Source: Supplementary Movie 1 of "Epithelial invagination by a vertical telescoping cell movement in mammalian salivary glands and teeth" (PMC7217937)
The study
The authors ask how the flat epithelium of early mouse salivary gland and tooth placodes bends into the underlying mesenchyme, using fixed tissue, 3D cell-shape analysis, live explants and inhibitors.

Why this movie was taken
To watch individual cells of an invaginating submandibular salivary gland placode. The explant is from an E11.25 mT/mG mouse embryo carrying tamoxifen-inducible Cre, with no inhibitor mentioned. Tamoxifen makes scattered cells express membrane GFP, so grey-white outlines are labelled cells; dark areas may contain unlabelled cells. The tissue was imaged live en face by confocal microscopy (63x objective) and is shown as one transverse (side) view. Frames are 30 min apart, 10 time points; the file has some repeated frames. No clock or scale bar is visible in the frames supplied. Yellow arrows in the opening frame are the authors' pointers; the yellow dotted curve is not explained, but probably traces the epithelial surface.

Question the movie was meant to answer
Do labelled placode cells change shape or position over hours, and if so, on which part of the cell and in which direction relative to the placode centre?

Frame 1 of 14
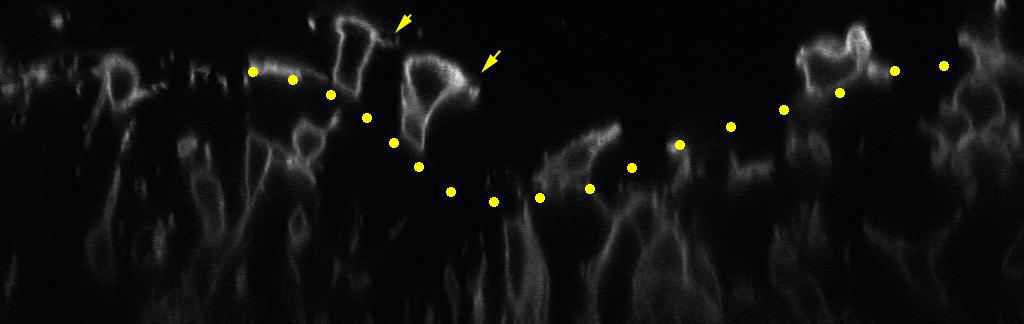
The submandibular salivary gland begins as a placode, a thickened patch of oral epithelium that bends into the underlying mesenchyme. Several processes could bend it: apical constriction could wedge cells, cells could shear vertically past their neighbours, or surface cells could crawl inward or contract over the centre. Mosaic membrane GFP separates these options by outlining single cells among unlabelled neighbours, so shape and position can be followed over hours.

The placode is already invaginating, with the dotted curve dipping between two shoulders. Both arrowed cells stand on the near slope with oblique lower ends that rest on the curve and slope with it. The curve therefore probably marks the base of the epithelium, with the arrowed cells as basal epithelial cells, the dark space around them as unlabelled epithelium, and most of the dimmer, slender cells below as mesenchyme. One arrowed cell is a narrow column with a thin extension at its apical end; the other has a broad head, a tapered base and membrane concentrated at its apical corner. Both projections point toward the placode centre, suggesting centripetal polarity. In tooth placodes, shoulder cells send such apical protrusions inward while still attached to the basal lamina (PMC4784948). Here they could be active protrusions pulling on neighbours or passive distortions of crowded cells; one frame cannot show motion or force.

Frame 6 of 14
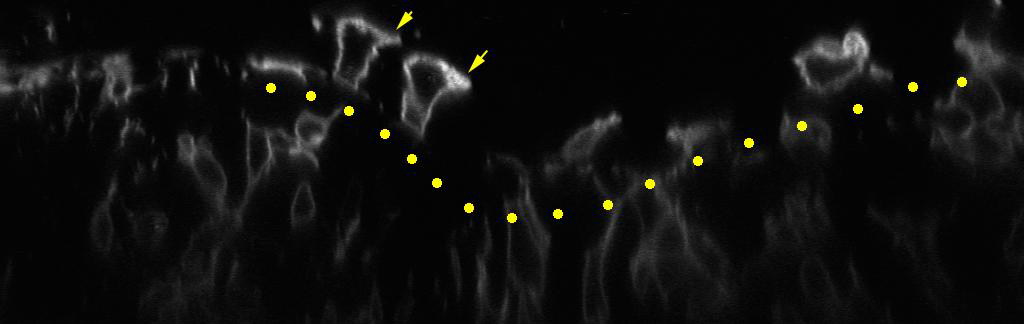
The arrowed epithelial cells keep their polarity toward the placode centre over about 30 minutes while remodelling their apical ends. The narrow cell broadens its head until the former thin extension becomes a tapered corner; its neighbour replaces a ragged tip with a compact, membrane-rich point that reaches slightly less far. Neither cell body advances toward the centre. Persistent bias with changing form fits active, probably actin-driven, protrusion better than random distortion, though pulling remains unproven.

On the opposite slope, another labelled cell now shows a broader upper end with a bright tip facing inward, hinting at two-sided centripetal polarity. The slanted cell between still points away from the dip's lowest point, so polarity is not uniform, or the true centre lies nearer that cell.

The deep cells under the dip rise by roughly 4 to 5 µm while the shoulders stay level, and the bases of the arrowed cells rise by about half as much. The fold thus becomes shallower, probably because the explant relaxes or flattens, although a different section could contribute. The dotted curve moves as a rigid shape to a lower, sideways position that the cells do not follow, so its descent does not show deepening.

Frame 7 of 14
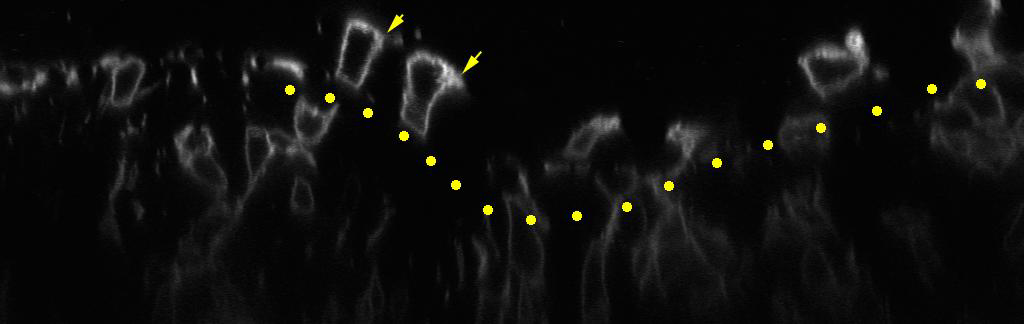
Both arrowed cells show shorter inward-facing corners within about 30 minutes, while their lower ends stay nearly in place. The upper cell becomes a plain, straight-sided column: its tapered corner pulls back and its apical rear edge moves inward by about 2 µm, narrowing the head from both sides. A faint, detached patch remains where the tip was, so part of the arm probably still reaches inward just outside this section. Its neighbour keeps a membrane-rich corner toward the placode centre, but the corner is shorter and more diffuse, a clearer case of partial withdrawal. The projections therefore look dynamic, probably through actin-driven extension and retraction, but a retraction without advance gives no evidence of traction.

On the opposite slope, the inward-pointing cell gathers its membrane into a compact head above a thin stalk, still biased toward the centre. Farther out, a shoulder cell carries a bright bleb-like knob on its outward side, so centripetal polarity is not universal.

The dotted curve slides sideways while the cells do not follow, so this shift shows no tissue movement.

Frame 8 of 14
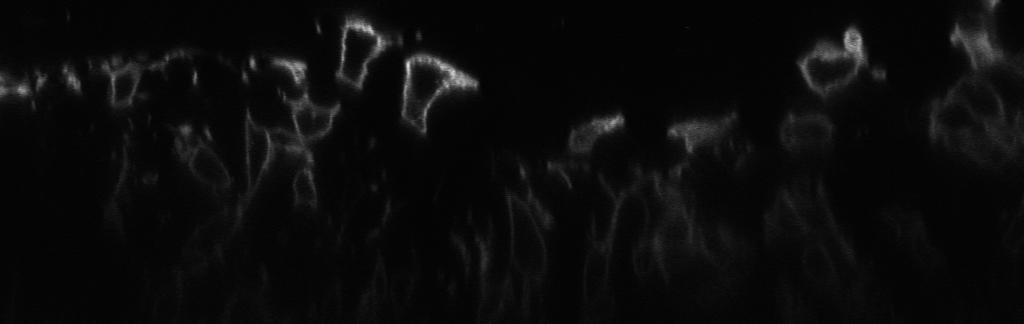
The arrowed cell nearer the placode centre re-extends its apical corner, pointing inward again. Within about one 30-minute interval, the short, diffuse corner becomes a long, sharp, membrane-rich wedge, the apical edge slopes down toward the tip, and the lower body slims. Its outer side and lower end hardly move, so this is a local shape change rather than whole-cell crawling. The upper cell also regains a small inward corner above a narrower waist.

Extension after withdrawal, in the same direction, supports cycling, polarised protrusion, probably driven by actin. Such a tip could reach over and grip neighbours nearer the centre, but the unlabelled neighbours cannot be seen and traction remains unproven.

On the opposite slope, the compact-headed cell now has a broad, flattened top that reaches mostly outward, though a different part of it may have entered the section. This weakens my earlier suggestion of two-sided centripetal polarity. The shoulder cell keeps its outward knob.

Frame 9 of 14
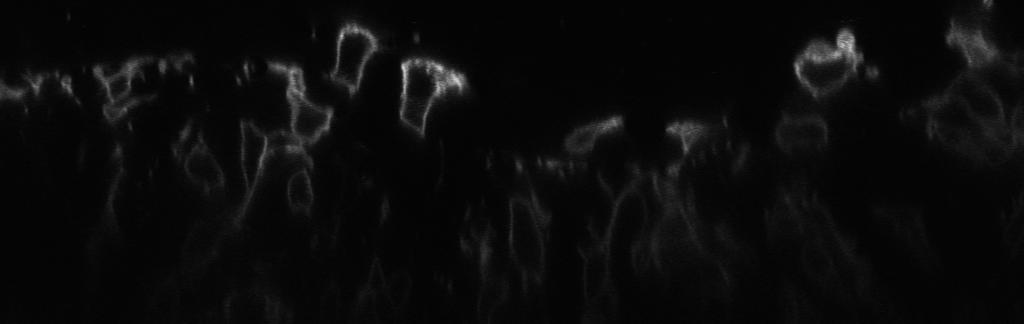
The arrowed cell nearer the placode centre partly retracts its apical projection while keeping it aimed inward. The long wedge becomes a shorter, blunter, ragged tip, and bright membrane now partly separates it from the cell interior, as in a thin, ruffled or folded lamella. The lower end stays nearly still, so the cell body has not followed the tip inward. The upper cell's small corner and waist smooth out. A deeper cell farther out also blunts its inward-facing point, but it lies under the epithelial base and is probably mesenchymal, so it says little about epithelial polarity.

The nearest arrowed cell has now withdrawn, re-extended and withdrawn again, which supports cycling protrusion, probably driven by actin turnover. Cycles could repeatedly grip and pull neighbours, but no anchorage or net advance is visible here. A slight sideways shift shared by many cells looks like drift.

On the opposite slope, the broad-topped cell returns to a compact head above a thin stalk, so its outward reach was brief, or a passing change of section, and is weak evidence of outward polarity.

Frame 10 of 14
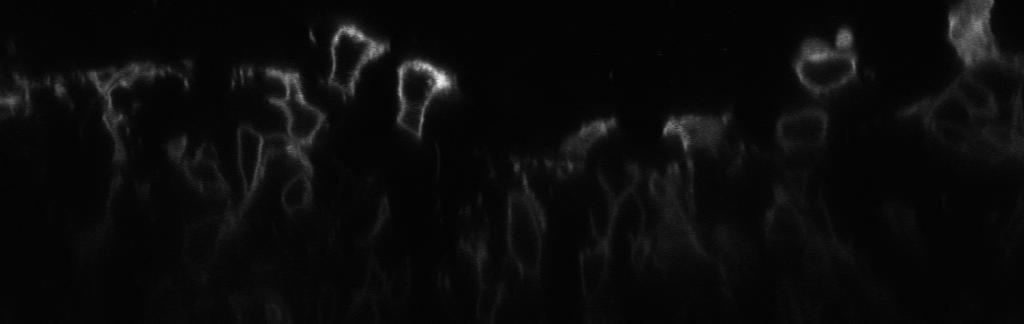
The two arrowed cells are at opposite phases of their protrusive activity. The upper cell rebuilds an inward-facing apical corner: its smooth shoulder becomes a broad, membrane-rich wedge reaching toward the placode centre. Its neighbour draws its ragged projection back into a short, dense point on the same side, probably as a thin lamella folds up or collapses, though a turned tip could look similar. Their lower ends drift slightly outward, but cells on the opposite slope shift the same way, so neither body moves much within the tissue. Opposite changes in adjacent cells argue against drift or a uniform focus shift, and suggest that each cell runs its own protrusion cycle, probably through local actin assembly and contraction, within a shared centripetal bias.

On the opposite slope, the stalked cell spreads its head outward again while keeping a bright inward corner. I earlier called that spread brief; its return makes this cell's polarity ambiguous, although its hazy fill could be membrane grazing the section.

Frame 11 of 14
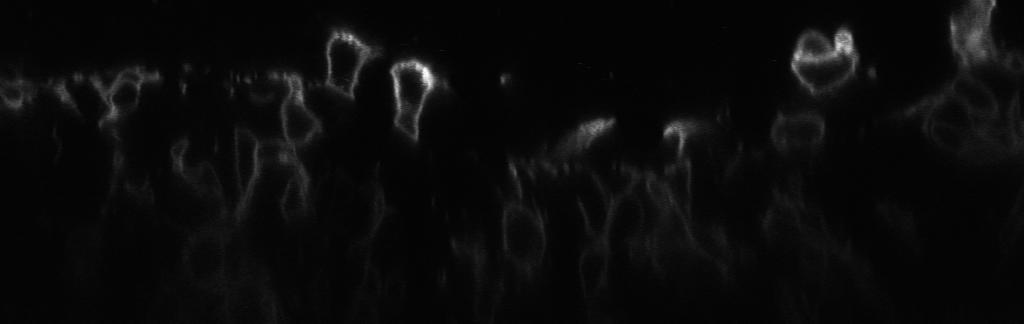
Both arrowed cells now withdraw their inward projections together, so their protrusion cycles are not locked in alternation. The upper cell shrinks its broad wedge to a small, dimmer corner. Its neighbour absorbs its dense point into a rounded shoulder, where membrane stays concentrated on the side facing the placode centre, as if the cell keeps its polarity between extensions. Faint signal still reaches inward beyond both cells, so thin lamellae may persist partly outside this section.

Both bodies shift slightly, away from the centre on this slope, but cells on the opposite slope and in the mesenchyme shift in the same direction, there toward the centre. Most of this is therefore drift of the explant, with at most about 1 µm of extra outward movement by the neighbour, and again there is no centripetal advance.

On the opposite slope, the stalked cell loses its hazy outward spread but keeps its bright inward corner, favouring my earlier suspicion that the haze was membrane grazing the section. The shoulder cell now shows a rounded lobe beside a brighter knob, possibly blebbing, though its cause is unclear.

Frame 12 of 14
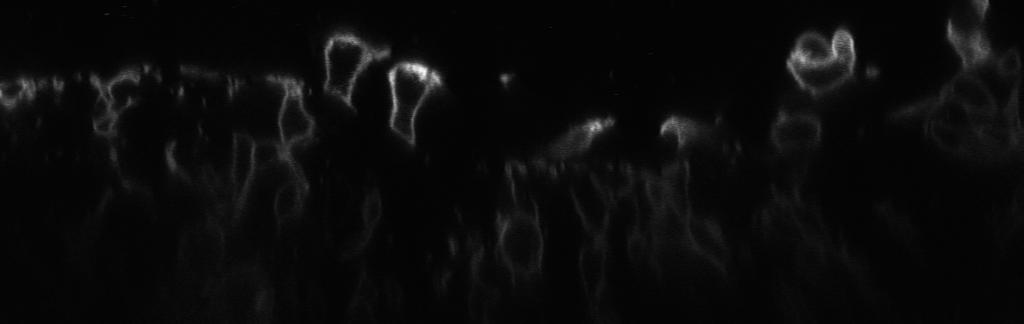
Both arrowed cells re-extend their apical corners toward the placode centre within about 30 minutes of withdrawing them. The upper cell sends out a narrow arm with a blunt end, roughly 4 µm farther, where only a faint haze lay before, so that haze was probably a thin lamella or the base of this arm. Its neighbour regains much less, turning its rounded shoulder into a short projecting corner, with a notch separating the tip from the dense apical membrane. Renewed extension in the same direction suggests that polarity outlasts each protrusion, probably through a persistent apical site of actin assembly.

The cell bodies shift slightly outward, but most of the field drifts the same way, so extension has not produced net inward movement. The arm could be gripping an unlabelled neighbour, but no attachment or pull is visible.

On the opposite slope, the stalked cell regains a little of its hazy outward spread as its stalk fades, consistent with a changing section. The shoulder cell's knob lengthens into an upright lobe, which could be a bleb or a rounding cell's protrusion.

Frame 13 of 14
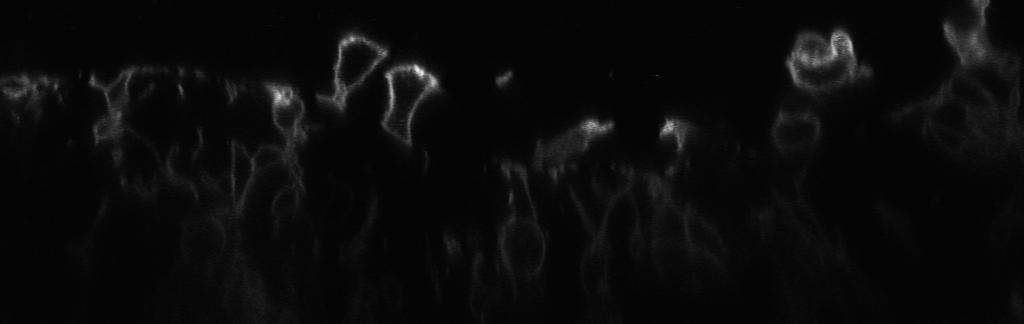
The upper arrowed cell converts its narrow arm into a broad apical wedge within about 30 minutes: the tip holds its place while the upper rear edge moves inward by about 3 to 4 µm and the cell body fills the space behind it. Its lower end narrows to a stalk with a thin extension pointing away from the placode centre, so the cell now leans inward. This is the clearest hint so far of an apical body following its protrusion, as an anchored tip and rear contraction could produce. However, the lower end does not advance, and a rotated cell or a different slice through it could look similar.

The other arrowed cell keeps its bright inward corner, but its notch smooths out and its body shifts slightly outward while the opposite shoulder stays put. These opposite movements argue against uniform drift. A rounded, membrane-rich cell farther out lies under the epithelial base and is probably mesenchymal, so its lack of an inward point does not bear on epithelial polarity.

On the opposite slope, the stalked cell again loses much of its haze but keeps its bright corner, while the shoulder cell's lobe shortens.

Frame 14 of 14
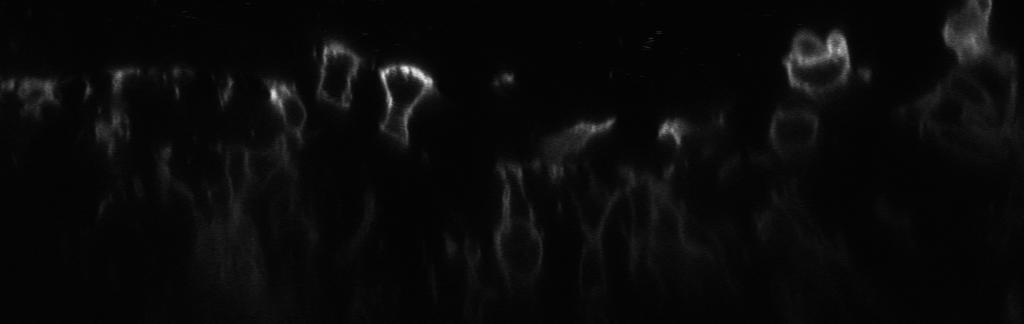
The upper arrowed cell gives up its inward lean, pulling in its apical wedge and becoming a short, blunt column with a broad lower end. Its rear edge also moves back outward by about 4 µm, far more than the field drifts, so the apical advance I suggested in the last note was not kept. Its dimmer, blurred outline means a different slice could account for part of this.

Its neighbour keeps a wide apex with a membrane-rich inward corner above a tighter waist. Bright membrane now lines most of the apical edge, probably as ruffles or folds fed by continuing actin turnover. With its head wider than its base, the cell does not look apically constricted, although its inward reach is now only about half of what it was at the start. On the opposite slope, the stalked cell keeps its bright inward corner, while the slanted cell still points up that slope, away from the dip's lowest point.

Overall, the clearest epithelial cells repeatedly remodel apical projections biased toward the placode centre, without sustained centripetal advance. That fits protrusive crawling or pulling on neighbours, but testing traction needs visible neighbours, force measurements or actin inhibition.

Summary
The salivary placode is a thickened epithelium bending into mesenchyme. Mosaic membrane GFP shows single cells over about 4.5 hours: a few epithelial cells on both slopes, standing on the dotted curve, and below it many dimmer, slender cells that are probably mesenchyme. The curve most likely marks the epithelial base, because the oblique bases of both arrowed cells rest on it in frame 1. At the outset both cells point apical corners toward the placode centre. By about 1 hour (frame 7) both corners look shorter, and over the next hours they extend and withdraw, sometimes out of phase (frame 10, about 2.5 hours), sometimes together (frame 12, about 3.5 hours). The upper cell keeps cycling and ends blunt; its neighbour keeps a broad, membrane-rich apex, but its reach falls by about half. Neither body moves steadily inward, and most of their small outward shift is drift shared with the opposite slope. Actin turnover probably drives these cycles, and the tips could pull on neighbours. The dip does not deepen: tissue beneath it rises by about 5 µm relative to the shoulders, mostly in the first interval, perhaps because the explant relaxed or flattened, or the section changed.

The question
Partly answered. The labelled cells do change shape, mainly at the apical end, where projections extend and retract toward the placode centre while the bases stay at the epithelial base. The two arrowed cells show this best: corners are present in frame 1, reduced in frame 7, and renewed in frames 8, 10 and 12. Frame 10 argues against drift because the neighbours change oppositely. In the companion movie of flat, non-placodal epithelium, isolated cells also have small apical flares, but these stay nearly constant for hours, so the active, directed remodelling is what marks the slope cells. Sustained inward movement is not shown: the lean in frame 13 is lost by frame 14. Centripetal bias is clear on the near slope and less certain on the far one, where the stalked cell keeps an inward corner but the slanted cell points away. Known models have peripheral placode cells extending apical protrusions inward while attached to the basal lamina (PMC4784948), or climbing over central neighbours and pushing them down (PMC9742543). The movie fits the protrusive part of both, but a few cells in one section, with unlabelled neighbours, cannot show traction, vertical shear or that protrusions cause invagination.

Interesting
1. A deep cell under the dip seems to change from a slender column (frame 1) to a spindle (frame 10), then a rounded body with a narrow neck reaching up to the epithelial base (frames 12 and 14). It is probably a mesenchymal cell rounding up, perhaps to divide, rather than a wedging epithelial cell. Confidence is low to moderate, since the section may have shifted. An E-cadherin or basement-membrane label would settle its identity, and nuclear and phospho-histone labels with 3D tracking its behaviour.

2. The far shoulder cell carries a rounded lobe and a knob for hours, longer than typical blebs last. It might be dividing, dying, or overlapping a second labelled cell. I am confident that the structure persists, but not of its cause. Volume imaging with caspase and DNA reporters would test this.

3. The arrowed cells' directional bias outlasts individual protrusions, suggesting a stable polarity cue. Confidence is moderate, as only two cells show it well, thin arms can leave the section, and the upper cell's reach alternates almost frame by frame, so 30-minute sampling may hide faster cycles. Faster volume imaging with an actin reporter, plus laser cuts or Rac inhibition, would test it.

